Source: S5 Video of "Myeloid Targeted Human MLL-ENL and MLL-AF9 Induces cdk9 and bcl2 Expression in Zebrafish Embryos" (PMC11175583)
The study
The authors express human MLL fusion genes found in acute myeloid leukemia (MLL-ENL or MLL-AF9) in zebrafish embryos under the lysozyme C (lyz) promoter, which targets the myeloid lineage, and test what this does to myeloid cells.

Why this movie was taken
It is the control for a pair of time-lapse movies; the other shows embryos injected with lyz:MLL-AF9. It shows a living control embryo at 48 hours post fertilization, imaged on the yolk. The line carries Gal4:spi1b and UAS:EGFP, called spi1b:GFP in the paper; spi1b is used as a marker of myeloid progenitor cells and macrophages. Single panel, GFP shown in grey on black; the yolk itself is not visible. Laser scanning confocal, one image every 30 s for 10 min (21 frames, a few of which may be repeats). The figure legend for the matching stills gives anterior to the left. No clock or scale bar is visible in the frames, and the pixel size is not given.

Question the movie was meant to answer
How do the GFP-positive cells on the yolk of a control embryo behave over ten minutes, in shape and in position?

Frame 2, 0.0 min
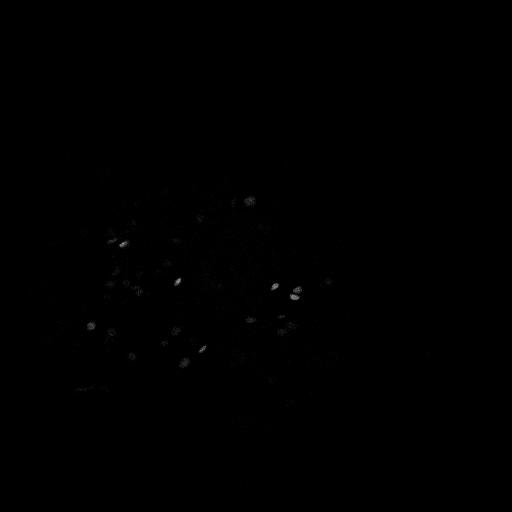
The labelled cells are the embryo's early myeloid cells, spread singly over the yolk. In zebrafish, primitive myeloid precursors that express spi1b, the gene for the transcription factor Pu.1, arise in the anterior lateral mesoderm and move onto the yolk on the first day. There many become macrophages, crawling in the thin space between the yolk and the overlying skin by actin-driven protrusion, while others enter the blood flowing across the yolk. Gal4 made under spi1b control drives EGFP, so the signal marks cells that express spi1b or did so recently, since EGFP is long-lived; it does not separate progenitors from macrophages. This embryo carries no MLL fusion and sets the normal baseline for shape and movement.

At the start, roughly ten clear cells and many fainter ones lie scattered from anterior to posterior, without a large cluster. Most are compact, round or short ovals, and none shows a long protrusion, although thin, dim processes could go undetected. Two cells toward the posterior lie side by side; they could be recent daughters or a chance contact. Fainter cells may express less EGFP or sit off the focal plane on the curved yolk. One frame cannot tell whether the ovals are crawling, resting or carried by blood.

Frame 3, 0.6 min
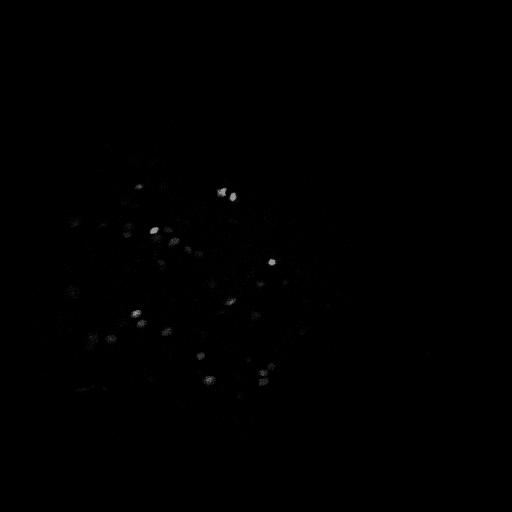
Most of the labelled cells are probably riding the blood that crosses the yolk rather than crawling on it. In about half a minute nearly the whole pattern has been replaced: the posterior pair and its neighbour are gone, and clear cells now sit where none were, many of them two or more cell widths from any earlier one. Macrophages in other zebrafish work crawl at a few micrometres per minute (2 to 2.5 on the larval heart, PMC7604347), too slow for this. A faint streak at the anterior edge has stayed put, which argues against a shift of the whole embryo. At 48 hours blood normally returns to the heart across the yolk through the broad common cardinal veins, which could carry these cells.

The cells remain compact and separate, as expected for suspended cells, though one is angular or is two overlapping. Because a cell can move during the scan, the slanted ovals may not be true shapes. Individuals cannot be matched between frames, so direction and speed remain unknown, and the earlier pair cannot be tested as daughters.

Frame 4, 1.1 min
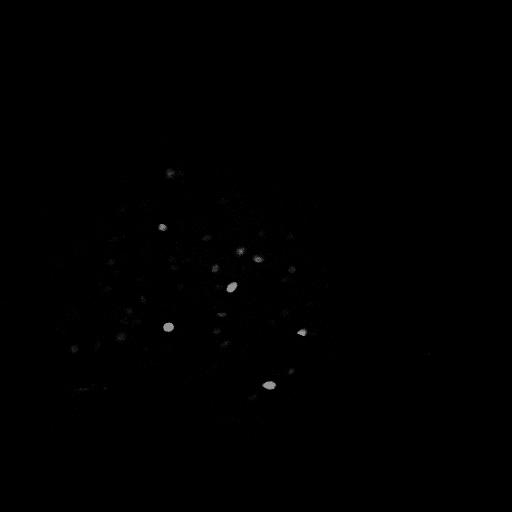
The blood is probably still sweeping labelled cells across the yolk, since the pattern has been replaced a second time. None of the clear cells from half a minute ago can be recognised in place, including the posterior pair and the group of three, while the faint anterior streak remains. A repeat turnover fits continuous flow better than a single jerk of the embryo. Three bright cells lie within about a cell width of earlier ones, but two of those earlier cells were much dimmer, and among so many new positions such neighbours could be chance.

No clear cell has settled, so I see no sign of macrophages holding to the yolk here, though dim ones could be missed. The three brightest cells are smooth and rounded or oval, and also the largest, well above the usual outline; they may be a larger cell type or simply lie in best focus. Two cells are pointed at one end. Flow could deform them, or movement during the scan could distort them, so the points are not evidence of crawling. Fewer cells are clear now, probably because each frame samples a different set of passing cells and depths, not because cells were lost.

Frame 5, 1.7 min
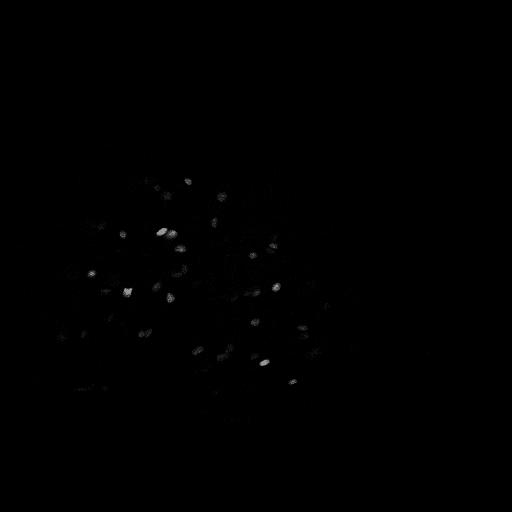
The blood is probably still carrying labelled cells across the yolk, since the pattern has turned over a third time while the faint anterior streak stays fixed. The three brightest cells have gone from their places. Two cells, one anterior and one posterior, now lie within about a cell width of earlier ones, but their shape or brightness differs, so they could be new arrivals or briefly slowed cells.

Roughly twice as many cells are distinct now, which supports the earlier view that the drop was sampling, not loss. Division could not add them in half a minute. Cells passing independently would by themselves give counts that swing this far from one image to the next, so the rise does not need a denser batch in the blood.

Several cells appear as close pairs, one bright and others dim. They could be neighbours passing by chance or, if several depths were combined, one moving cell recorded twice; pairing alone is not evidence of division. The cells remain compact, without long protrusions.

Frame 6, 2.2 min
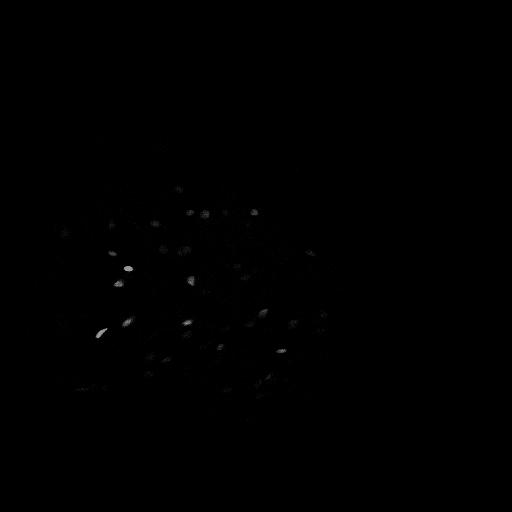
The blood is probably still carrying labelled cells across the yolk: the pattern has been replaced a fourth time while the faint anterior streak holds its place. The bright anterior pair has gone, and a few cells lie about a cell width from earlier ones, but with different shapes or brightness, so none is convincingly a cell that stayed. Fewer cells are distinct again, so the rise half a minute ago was not a lasting increase; independent passage of cells through the view is enough to explain both changes.

One anterior cell is now the most drawn out so far, about three times longer than wide and narrowed at one end. A crawling macrophage can look like this, but no such cell was there half a minute ago. Its neighbour and several cells farther back lean in a similar direction, which fits shared flow, or skew from moving during the scan, better than independent crawling. If this cell remains next time, adhesion becomes plausible; if it vanishes, transport does.

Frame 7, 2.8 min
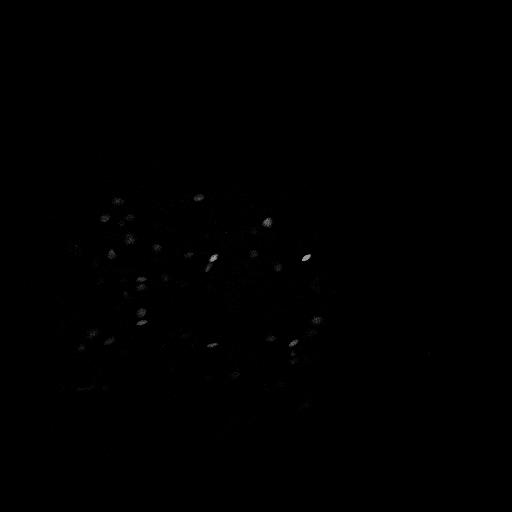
The blood is probably still carrying most of the labelled cells, and the test set in the last note favours transport. The drawn-out anterior cell has gone, with only dimmer, rounder cells about a cell width away. A crawling macrophage could round up, but would not be expected to lose most of its EGFP signal in half a minute. The other bright cells have also been replaced, while the faint anterior streak stays.

One anterior cell lies almost exactly where another was, but it has changed from a flat oval to a rounder, upright shape. It may have adhered briefly, or a new arrival may have landed there by chance.

Several close pairs are now stacked across the anterior-posterior axis, often with one member dimmer. Their shared alignment could reflect neighbours travelling in one stream, or single moving cells recorded twice if depths were combined. It does not suggest division, and the direction of flow remains unresolved.

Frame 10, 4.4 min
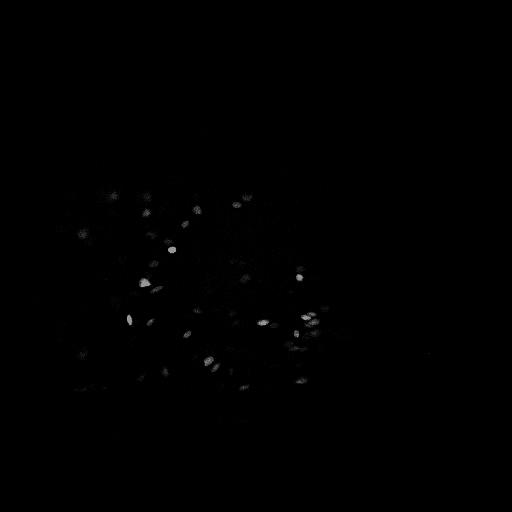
The blood is probably still carrying labelled cells across the yolk. The pattern turned over at each half-minute step while the faint anterior streak stayed put: distinct cells became sparse after 2.8 minutes, then increased to the densest crowd so far. Swings of this size are close to what independently passing cells would give, so they do not show that the blood's supply of labelled cells changed. The possible adherent anterior cell from the last note has left no clear cell in its place, so lasting attachment there is unsupported.

Toward the posterior, a loose group of several cells now lies where only scattered dim ones were half a minute earlier. That is too fast for division. They may have come together in passing, and one moving cell could appear more than once. Just anterior to them, a bright oval lies about half a cell length from one in the preceding image. It could be a slowed or briefly held cell, but it is now larger and brighter, so chance replacement is equally possible. The large cell with a pointed posterior side was not there before, and its point alone does not show crawling.

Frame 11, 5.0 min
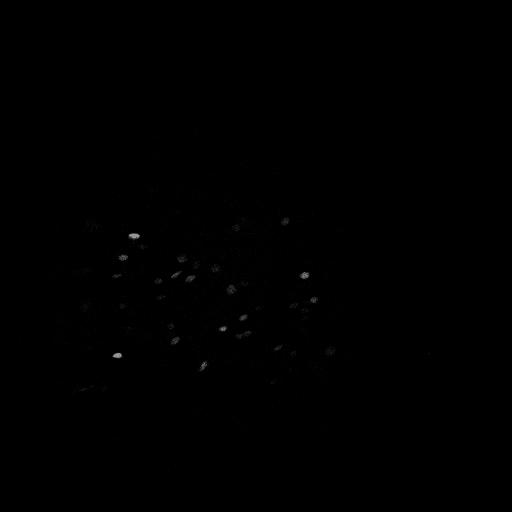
The blood is probably still carrying the labelled cells across the yolk, and the crowd of half a minute ago has thinned back toward the usual number. The loose posterior group has gone, leaving one clear cell and a few dim ones nearby. Cells gathering by adhesion or chemotaxis would not be expected to disperse so quickly, so the group was probably a chance meeting of passing cells. The bright oval just anterior to it has also gone, which weakens the idea that it was held, and so has the large pointed cell. The faint anterior streak stays.

Two cells, one far posterior and one midway along, lie within about a cell width of earlier ones, but each has a different shape, so neither is convincingly the same cell.

Many mid-field cells lean the same way in both images although the individuals have been replaced. A shared slant that outlasts its cells suggests a common influence, either alignment by flow or scan skew, rather than independent crawling.

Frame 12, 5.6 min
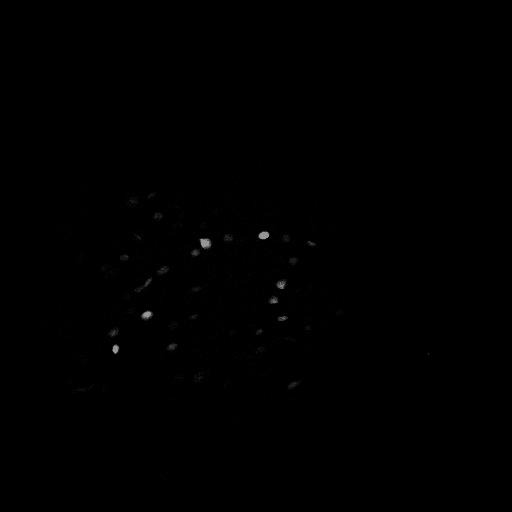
The blood is probably still carrying most labelled cells across the yolk: the bright cells have nearly all been replaced, while the faint anterior streak stays. The middle of the field has largely emptied, and a loose string of cells lies farther posterior where none of them was before; scattered cells passing independently will leave such gaps and strings by chance.

Three anterior cells are candidates for brief holding. One dim cell sits almost exactly where a brighter one was, and two others lie within a cell width of earlier cells. However, one has changed from a flat to an upright oval and another is dimmer, so chance replacement remains possible.

A thin, bent anterior shape could be a stretched cell or two cells end to end; persistence would favour adhesion. The large bright cell has one sharp corner, which is not enough to show a protrusion. Many cells keep the earlier slant, but two thin ones lean the opposite way, so any alignment by flow or scan skew is not uniform across the yolk.

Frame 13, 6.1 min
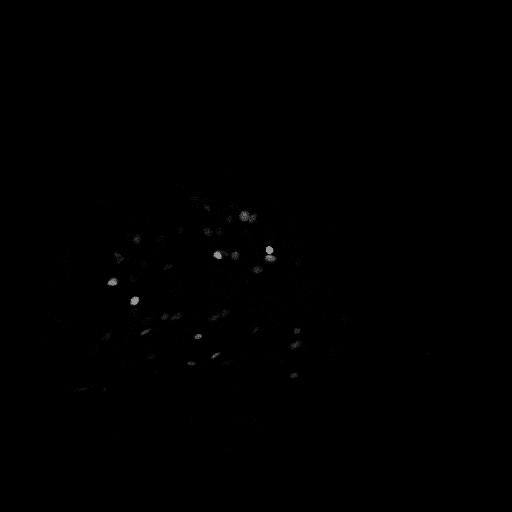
The blood is probably still carrying most labelled cells across the yolk: every bright cell has been replaced within half a minute, while the faint anterior streak holds its place. The thin, bent anterior shape has gone, so lasting adhesion there is unsupported.

A few dim cells still lie within a cell width of earlier ones. The most interesting is an anterior cell that was a flat oval and is now a small, irregular, angled shape in nearly the same spot. It could be a held cell changing shape, or two dim new arrivals.

Two bright cells now touch farther posterior, one round and one flattened, where neither was before. They probably met in the stream; nothing here shows a division.

Shape also differs by region: cells on one flank of the yolk are mostly round, whereas many on the other are thin and slanted. Flow speed or direction may differ between these regions, altering the cells or their skew during the scan, so this need not mean two cell types.

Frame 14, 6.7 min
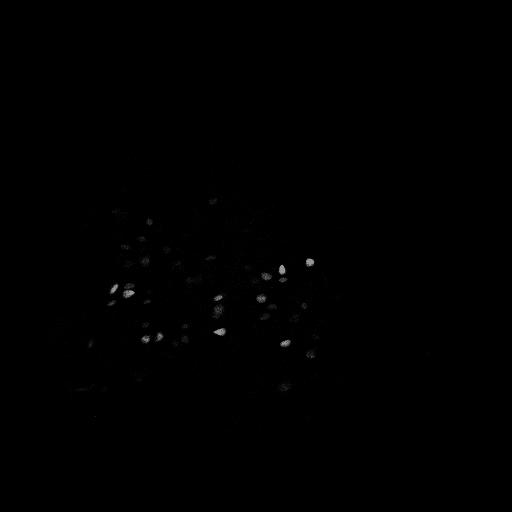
The blood is probably still carrying most labelled cells across the yolk: several bright cells now occupy the nearly empty mid-to-posterior region, while the faint anterior streak stays put. They include a teardrop-shaped cell with its point toward the head. Flow or scan distortion could taper it, so the point alone does not show crawling.

Two bright anterior cells lie about a cell width from earlier bright ones, making them better candidates for slowing or brief attachment than the dim cells. However, one has changed from a flat to a narrow, slanted oval and the other from round to pointed, so replacement remains possible. The touching posterior pair is gone; a similar stacked pair lies a few cell widths away, with a gap and one dimmer member, and cannot be confirmed as the same cells.

The regional shape difference I noted at 6.1 minutes is weaker now, as some rounded cells occupy the flank that had mostly thin ones, but it has not vanished. Over the images so far, clear cells on that flank are slightly more drawn out (median length about 1.45 times width, against 1.3 on the other flank). The individuals keep changing, so the difference belongs to the place: flow, viewing angle on the curved yolk or scan skew could cause it, rather than two cell types.

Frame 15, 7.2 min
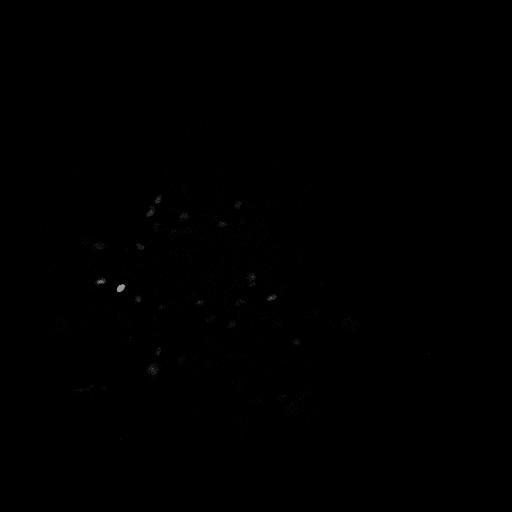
The bright cells of 6.7 minutes have mostly left the view, probably carried on by the blood, and few have replaced them. The mid-to-posterior group, including the teardrop-shaped cell, is gone, and only a few dimmer cells lie there. Death or loss of EGFP would not clear so many cells in half a minute. The faint anterior streak remains in place with similar brightness, which argues against bleaching or a general dimming of the image, though focus could still differ over the curved yolk. A sparse image like this one, or that after 2.8 minutes, can arise by chance when scattered cells pass independently, so it need not mean that fewer labelled cells are circulating.

One bright anterior cell now sits between the two bright candidates from 6.7 minutes. It shares the slant and brightness of the narrower one but is plumper and about a cell width away. If it is the same cell and typically about 10 µm wide, it moved up to about 20 µm per minute, fast for a crawling macrophage, so slow rolling or brief holding would fit better. A new arrival landing nearby is at least as likely. The other candidate has left no convincing match, so its attachment is unsupported.

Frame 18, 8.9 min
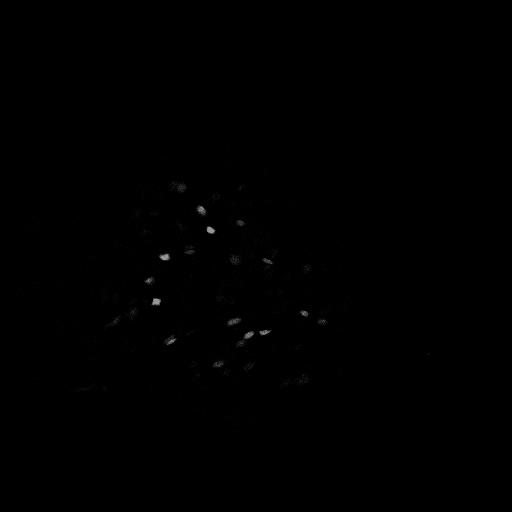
The blood is probably still carrying the labelled cells across the yolk, and clear cells are numerous again after the sparse image at 7.2 minutes. Some bright cells were back by 7.8 minutes, and each half-minute set was then almost entirely replaced, while the faint anterior streak stayed put. The bright anterior candidate from 7.2 minutes was gone half a minute later with no convincing match nearby, so slow rolling or holding there is now unsupported.

One anterior cell is now bright and four-cornered, almost exactly where a dimmer, two-part, slanted shape lay half a minute earlier. It could be a briefly held cell changing shape, but the jump in brightness makes replacement at least as likely.

In the mid-to-posterior region, slanted cells appeared at 7.8 minutes, left by 8.3, and have now been succeeded by others with the same lean. On the opposite flank, several cells lean the other way. Streams following different paths over the curved yolk could align them like this, though scan skew may contribute and, over the movie so far, the elongated cells of both flanks have mostly shared one lean.

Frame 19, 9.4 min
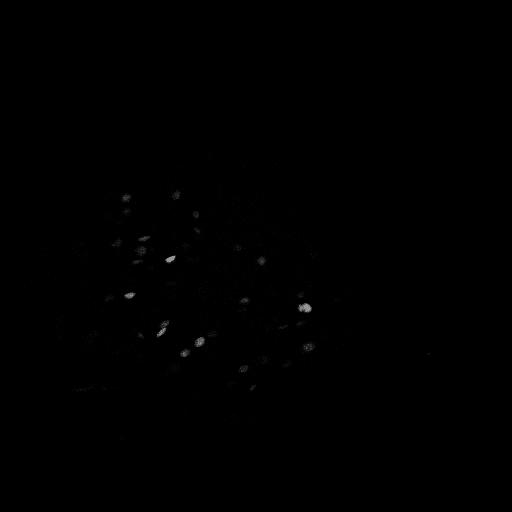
The blood is probably still carrying most labelled cells across the yolk. The four-cornered anterior cell has gone, so a lasting hold there is unsupported, and the slanted mid-to-posterior group has left only dim cells. The faint anterior streak stays.

Two positions remain candidates for brief holding. A bright anterior cell lies within a cell width of an equally bright one, but a blocky shape has become a slanted, pointed oval; a held cell could deform this way, or a new one could have arrived. Far posterior, a large two-lobed shape sits about half a cell length from a smaller, dimmer cell. A second cell may have met a held one, or two may be passing together; lobes alone do not show division.

On one flank, new cells repeat their predecessors' slant, as a common flow or scan skew would predict. On the other flank the opposite lean has given way to cells that are round or lean the common way, weakening my idea of two differently aligned streams.

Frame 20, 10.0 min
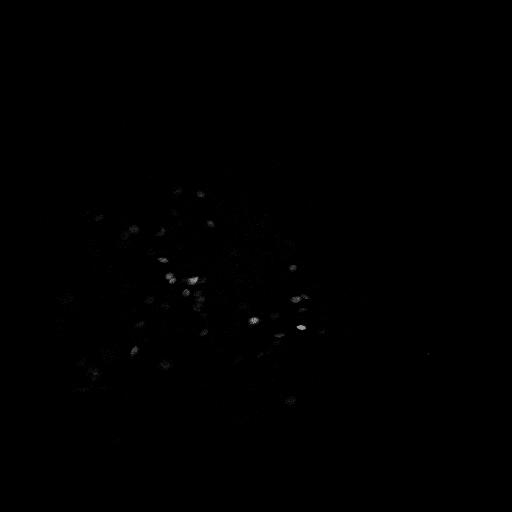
The blood is probably still carrying most labelled cells across the yolk at 10.0 minutes. A loose group, including a touching pair and a string of dim cells, now lies mid-field where there was almost nothing, and most bright cells of half a minute ago are gone. The faint anterior streak stays.

Of the two holding candidates, the anterior one stays open. The same spot, empty through the earlier images, has been covered in three successive ones: by a blocky bright cell at 8.9 minutes, a pointed one at 9.4 and now a flatter one about half as bright with the opposite lean. One cell held for about a minute while changing shape would look like this, but so would three passing cells, and the loss of brightness is hard to explain for one. Far posterior, the bright two-lobed shape has given way to a dimmer oval touching a fainter cell about a cell width away, so replacement is more likely than a held pair separating. The common slant persists.

Over ten minutes, these control cells stayed compact and mostly separate, with no lasting cluster, long protrusion or convincing division. Such rapid turnover suggests mostly circulating cells, and no labelled cell kept its place throughout. Half-minute sampling cannot follow individuals or exclude brief attachment.

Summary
Zebrafish primitive myeloid precursors that express spi1b arise in the anterior lateral mesoderm and spread across the yolk (PMC4389495); as other work shows, they either crawl there as macrophages or enter the blood. Here, Gal4:spi1b driving UAS:EGFP marks cells with present or recent spi1b expression. At 0.0 min they lay scattered, compact and mostly single. At each later half-minute step, nearly all clear cells occupied new positions, while a faint anterior streak stayed fixed, which argues against whole-embryo movement. Blood was probably carrying them across the yolk, since such turnover is too fast for macrophage crawling at a few micrometres per minute (PMC7604347). The number of clear cells varied, from 6 at 7.2 min to 21 at 1.7 and 4.4 min, but without significant excess over what independent passage of cells would give, so no change in supply is shown. Candidates for brief attachment were gone or poorly matched in the next image, except one anterior spot covered at 8.9, 9.4 and 10.0 min by cells of different shape. No division, lasting cluster or long protrusion was convincing.

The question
The movie answers partly. In shape, the control cells are round to oval, typically about 1.4 times longer than wide and at most about three times (2.2 min), sometimes tapered or angular, without clear long protrusions. In position, they do not stay: only about 3% of cells have another within half a cell width in the next image, no more than between images minutes apart. Cells that held or crawled at macrophage speed would raise this number, so most are mobile and probably circulating. No labelled cell stays in place for ten minutes, even at a few per cent of the brightest cells' signal. In the paired MLL-AF9 embryo, by contrast, about 92% of labelled cells lie within half a cell width of a cell in the next image, so they are nearly stationary; this is one embryo each and does not by itself prove the fusion is the cause. Individual paths, speed, direction and shape change cannot be read in the control, because half-minute sampling breaks identity and motion during the scan may distort outlines. Brief adhesion, as perhaps at the anterior spot, cannot be excluded.

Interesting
1. Few, if any, labelled cells appear attached to the yolk, although in the companion control movie of the tail many labelled cells stay put, so the line does mark settled cells elsewhere. By 48 hours, yolk macrophages may have left for tissues, or resident ones may have lost the reporter; moderately sure. Faster imaging with a macrophage reporter such as mpeg1, plus stopping the heart reversibly, would separate crawling from transport.

2. Brightness varies more than tenfold among cells. Circulating cells could differ in spi1b activity or age of EGFP, and some may not be myeloid at all, such as erythroid cells with inherited or leaky reporter; this is a guess, since depth also dims cells. Sorting bright and dim cells for lineage transcripts, or imaging with a gata1 reporter, would test it.

3. Elongated cells share one lean, about 20 degrees from the anterior-posterior axis, on both flanks and in nearly every image although the individuals change. Flow may stretch or align them, or movement during the scan may shear their outlines; low confidence, because the flow direction is not seen. Imaging the same embryo with the scan direction turned by 90 degrees, and with the heart stopped, would tell whether the lean belongs to the cells.

